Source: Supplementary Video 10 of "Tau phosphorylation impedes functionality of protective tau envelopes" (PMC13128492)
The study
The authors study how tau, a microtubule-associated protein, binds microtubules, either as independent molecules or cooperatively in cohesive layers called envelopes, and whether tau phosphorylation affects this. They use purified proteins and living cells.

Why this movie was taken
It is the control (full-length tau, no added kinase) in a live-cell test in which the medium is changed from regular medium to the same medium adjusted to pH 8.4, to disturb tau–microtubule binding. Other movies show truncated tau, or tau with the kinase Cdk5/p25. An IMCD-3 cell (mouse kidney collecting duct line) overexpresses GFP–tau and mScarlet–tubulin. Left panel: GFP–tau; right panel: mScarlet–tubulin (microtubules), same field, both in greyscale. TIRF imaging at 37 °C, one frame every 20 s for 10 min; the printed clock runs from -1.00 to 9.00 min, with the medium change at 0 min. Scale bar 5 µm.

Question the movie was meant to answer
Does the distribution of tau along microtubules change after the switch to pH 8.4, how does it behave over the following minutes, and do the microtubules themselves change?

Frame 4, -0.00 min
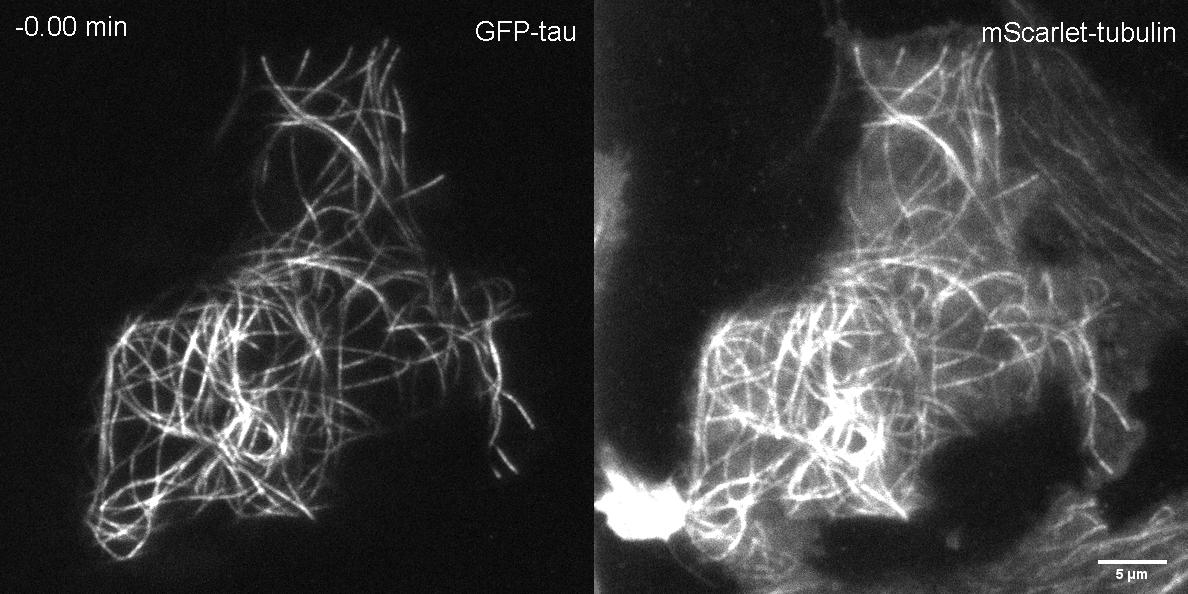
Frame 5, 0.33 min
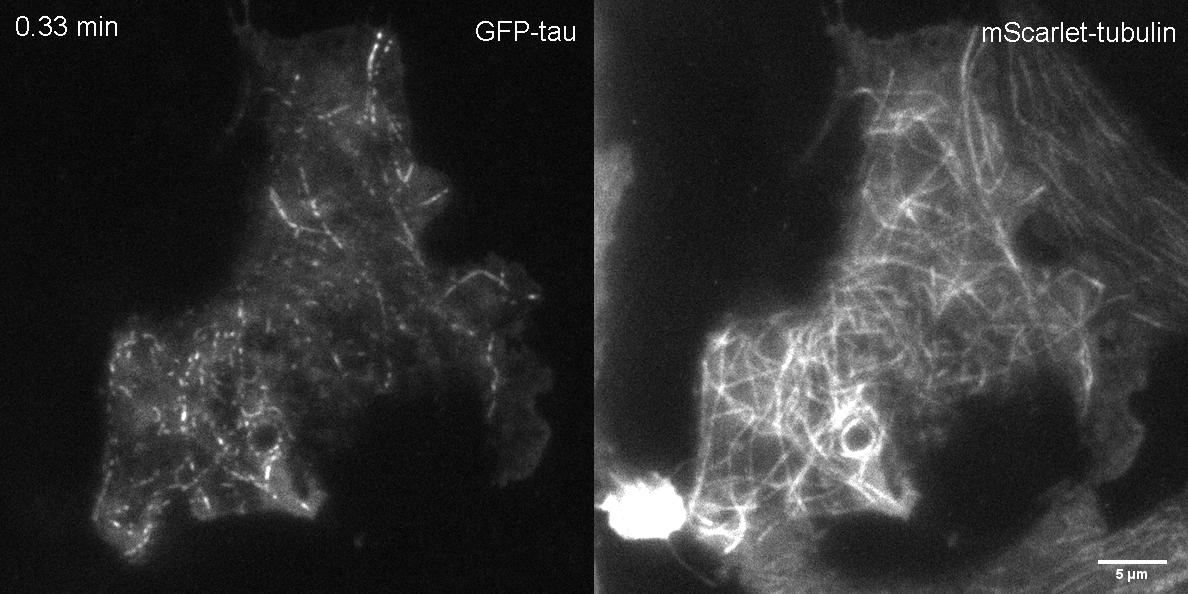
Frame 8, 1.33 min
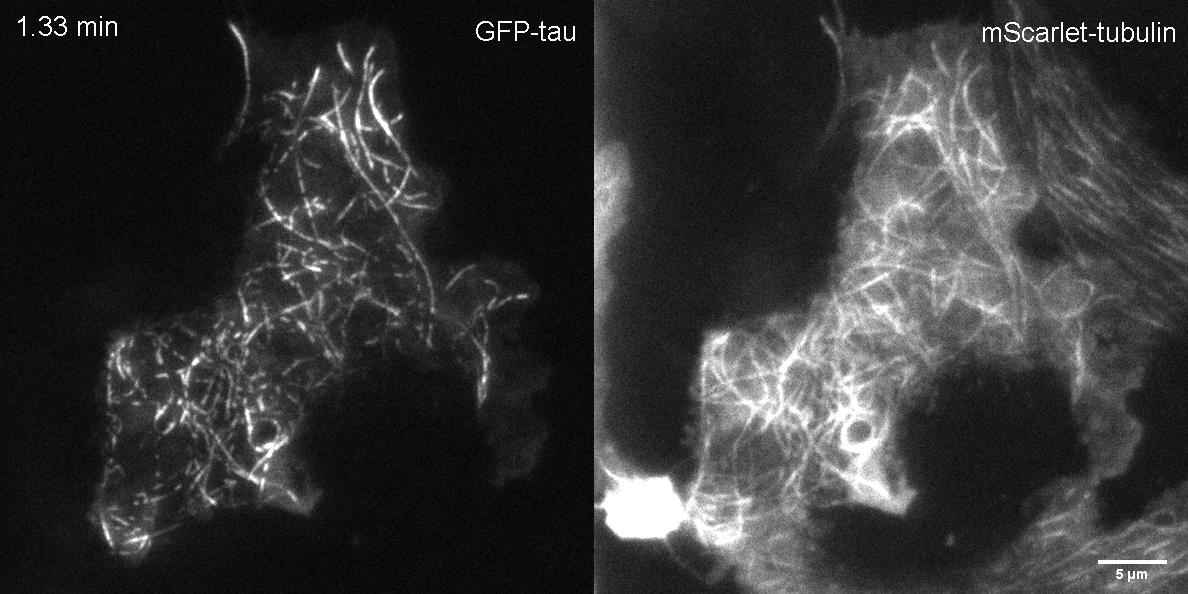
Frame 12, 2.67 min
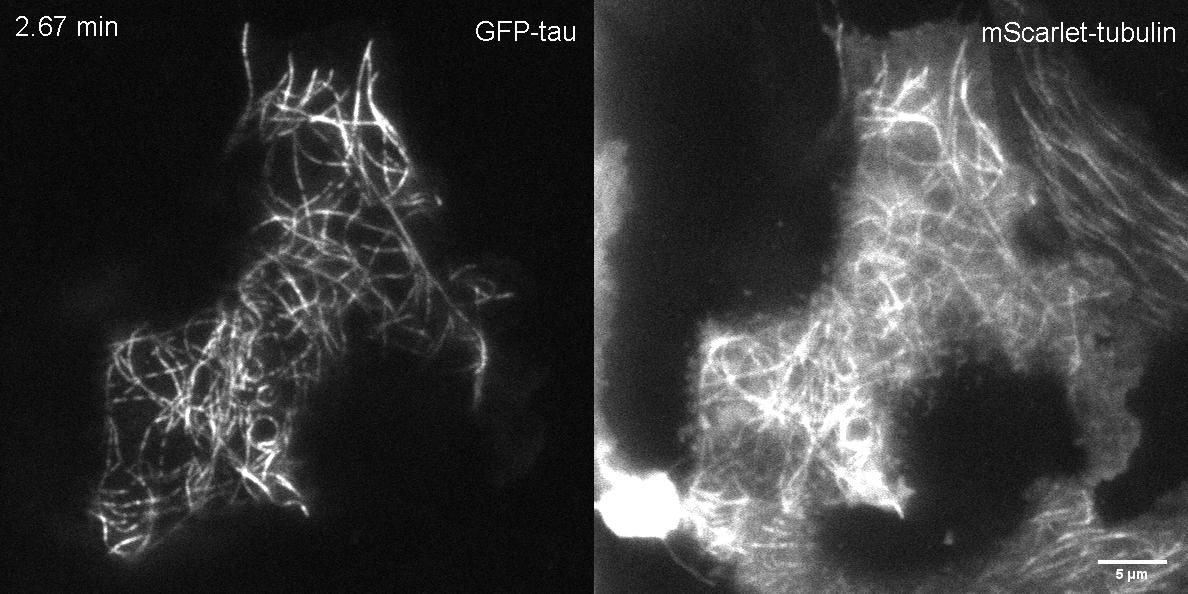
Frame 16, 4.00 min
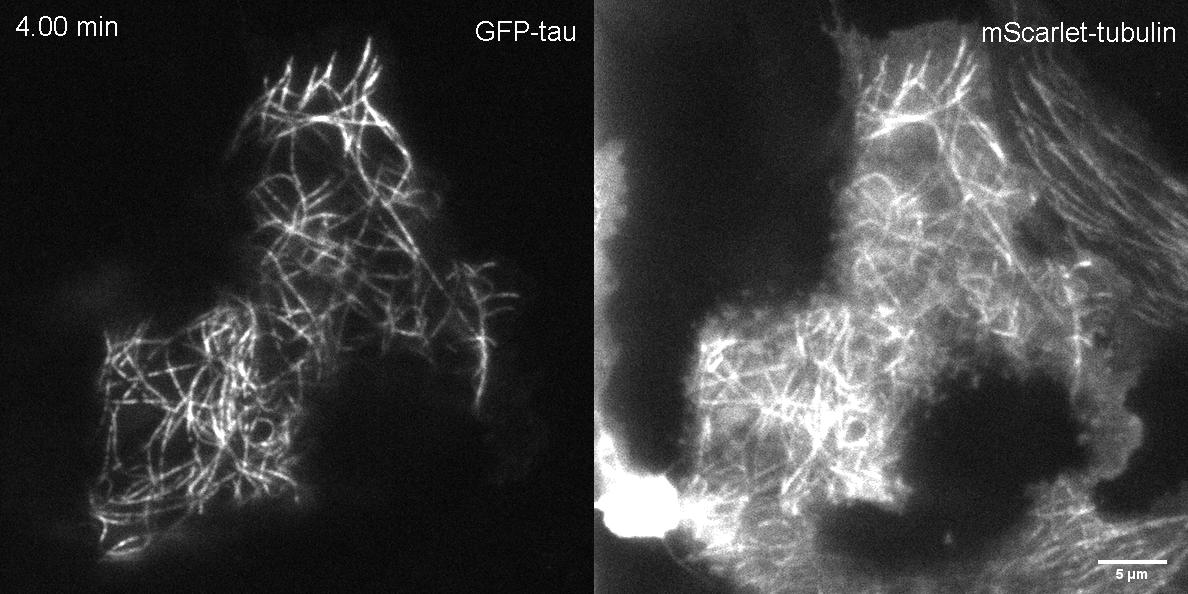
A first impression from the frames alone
Tau rebinds spontaneously while the alkaline medium stays on. Frames: tau falls to sparse patches at 0.33 min and stays that way through 0.67 min. A few strands refill at 1.00 min, much of the array is re-marked at 1.33 min, and the coat is nearly continuous by 4.00 min with no second release. Knowledge: cells defend cytosolic pH with acid-base transporters over minutes. Inference: the tau coat may act as a reversible read-out of cytosolic pH, or tau, tubulin or their modifying enzymes may adapt while pH stays high. The steep refilling between 1.00 and 1.33 min would suit a cooperative threshold, but a focus improvement at the same step exaggerates it.

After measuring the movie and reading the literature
Tau returns to microtubules after alkaline shock
In the one full-length-tau cell filmed, switching to alkaline medium made the protein tau fall off most of each microtubule by the next frame and return by itself over the next few minutes, as the source paper already reports, plots in 25 cells and explains.

The observation is real, in the one control cell filmed. When the medium is changed, tau leaves most of the microtubule array by the first frame afterwards: contrast on tubulin-marked filaments falls to 0.31 of its starting value and coverage from 0.86 to 0.26. It stays low at 0.67 min and reaches 0.63 at 1.33 min. By 4 min contrast is 0.80 and coverage 0.72, large but not complete; relative to tubulin contrast tau is back near 1.0. GFP between filaments does the opposite, 19 to 28 and back, as release and rebinding should. The tubulin filaments persist.

Focus was a fair worry. A neighbour without tau sharpens by about 30% between 1.00 and 1.33 min. Blurring the later frame to match lowers tau only to 0.56-0.57, still far above 0.37. The refilling is genuine, its steepness less so: frames are unusually different across this step and unusually alike just after it. A cooperative threshold cannot be read from one such step.

Loss repeats in both other pH movies, 4 of 4 cells; full return does not. Truncated tau regains 0.71 by 9 min. One Cdk5 cell recovers fully with a time constant of 2.8 min, but its neighbour peaks near 0.54 and falls to 0.30, which speaks against recovery as a universal rule. In truncated tau the cytoplasmic signal does not mirror rebinding either.

The cause is untested: there is no pH sensor, clamp or in-cell unchanged-pH control. The best inference is that alkaline stress weakens tau binding and the cell then restores its pH. The medium was NaOH-adjusted DMEM/F12 under 5% CO2 and may itself have drifted, so sustained pH 8.4 is an assumption. A disturbance from the exchange itself is not excluded, and adaptation has no support.

All of this is in the source paper. The text calls the release reversible, attributes the return "presumably" to recovery of intracellular pH, and cites this movie for full coverage by 9 min. Fig. 4e plots recovery in 25 cells per group, time constants 1.3 and 2.5 min; my single-movie values of 1.2 and 2.8 min agree. Extended Data Fig. 6a shows this cell. The return was the purpose of the assay. What is left, tau as a pH read-out or adaptation at high pH, is speculation these movies cannot test. Low interest.

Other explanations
1. The medium itself loses alkalinity: NaOH-adjusted DMEM/F12 under 5% CO2 drifts back (established chemistry). Probably slower than a 1.2 min recovery (inference). About 12% as main cause, likely as a helper. "pH 8.4 medium still on" is not verified.
2. Mechanical, thermal or osmotic effect of the medium change: not excluded; the unchanged-pH control of Extended Data Fig. 7a is in vitro microtubule length only. About 10%.
3. Tau, tubulin or modifying enzymes adapt while pH stays high: no test; Cdk5 changing the speed does not show adaptation. About 5%.
4. Focus, bleaching or photophysics: excluded as main cause. In tau-deltaN and Cdk5 movies focus also drifts, but blurring frame 4 to the worst focus there leaves tau:tubulin at about 1.0, against 0.10 and 0.29 measured.
5. Cooperative threshold behind the steep step: not established; the step coincides with refocus and uneven frame similarity, and the published mean of 25 cells is a smooth exponential.

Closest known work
PMC13128492 (source, opened): the nearest; same movie, same observation, same pH-recovery explanation, plotted time course. Left as new: only the focus and frame-spacing checks here, and the untested read-out or adaptation ideas.
PMC13619133 (opened by keyword): cites Siahaan 2026 for discontinuous tau at elevated pH and Siahaan 2022 for taxol; no recovery passage found.
PMC10066210 (opened by keyword): AE2 exports base at high cell pH; no tau.
Charafeddine et al. 2019 (tau histidines and pH): from memory only, not found, not opened, not used as a test.

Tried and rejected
Duplicate or spliced frames: noise uncorrelated in this movie. Focus as cause: tau-free neighbour and artificial blur in all three movies. Bleaching: off-microtubule signal rises on release. Median patch length was too noisy in the dense array to test growth from patch edges, so edge growth is not confirmed by me. Mirror-image cytoplasm test: held in the control cell, broadly in Cdk5 (43 -> 55 -> 45), failed in tau-deltaN.

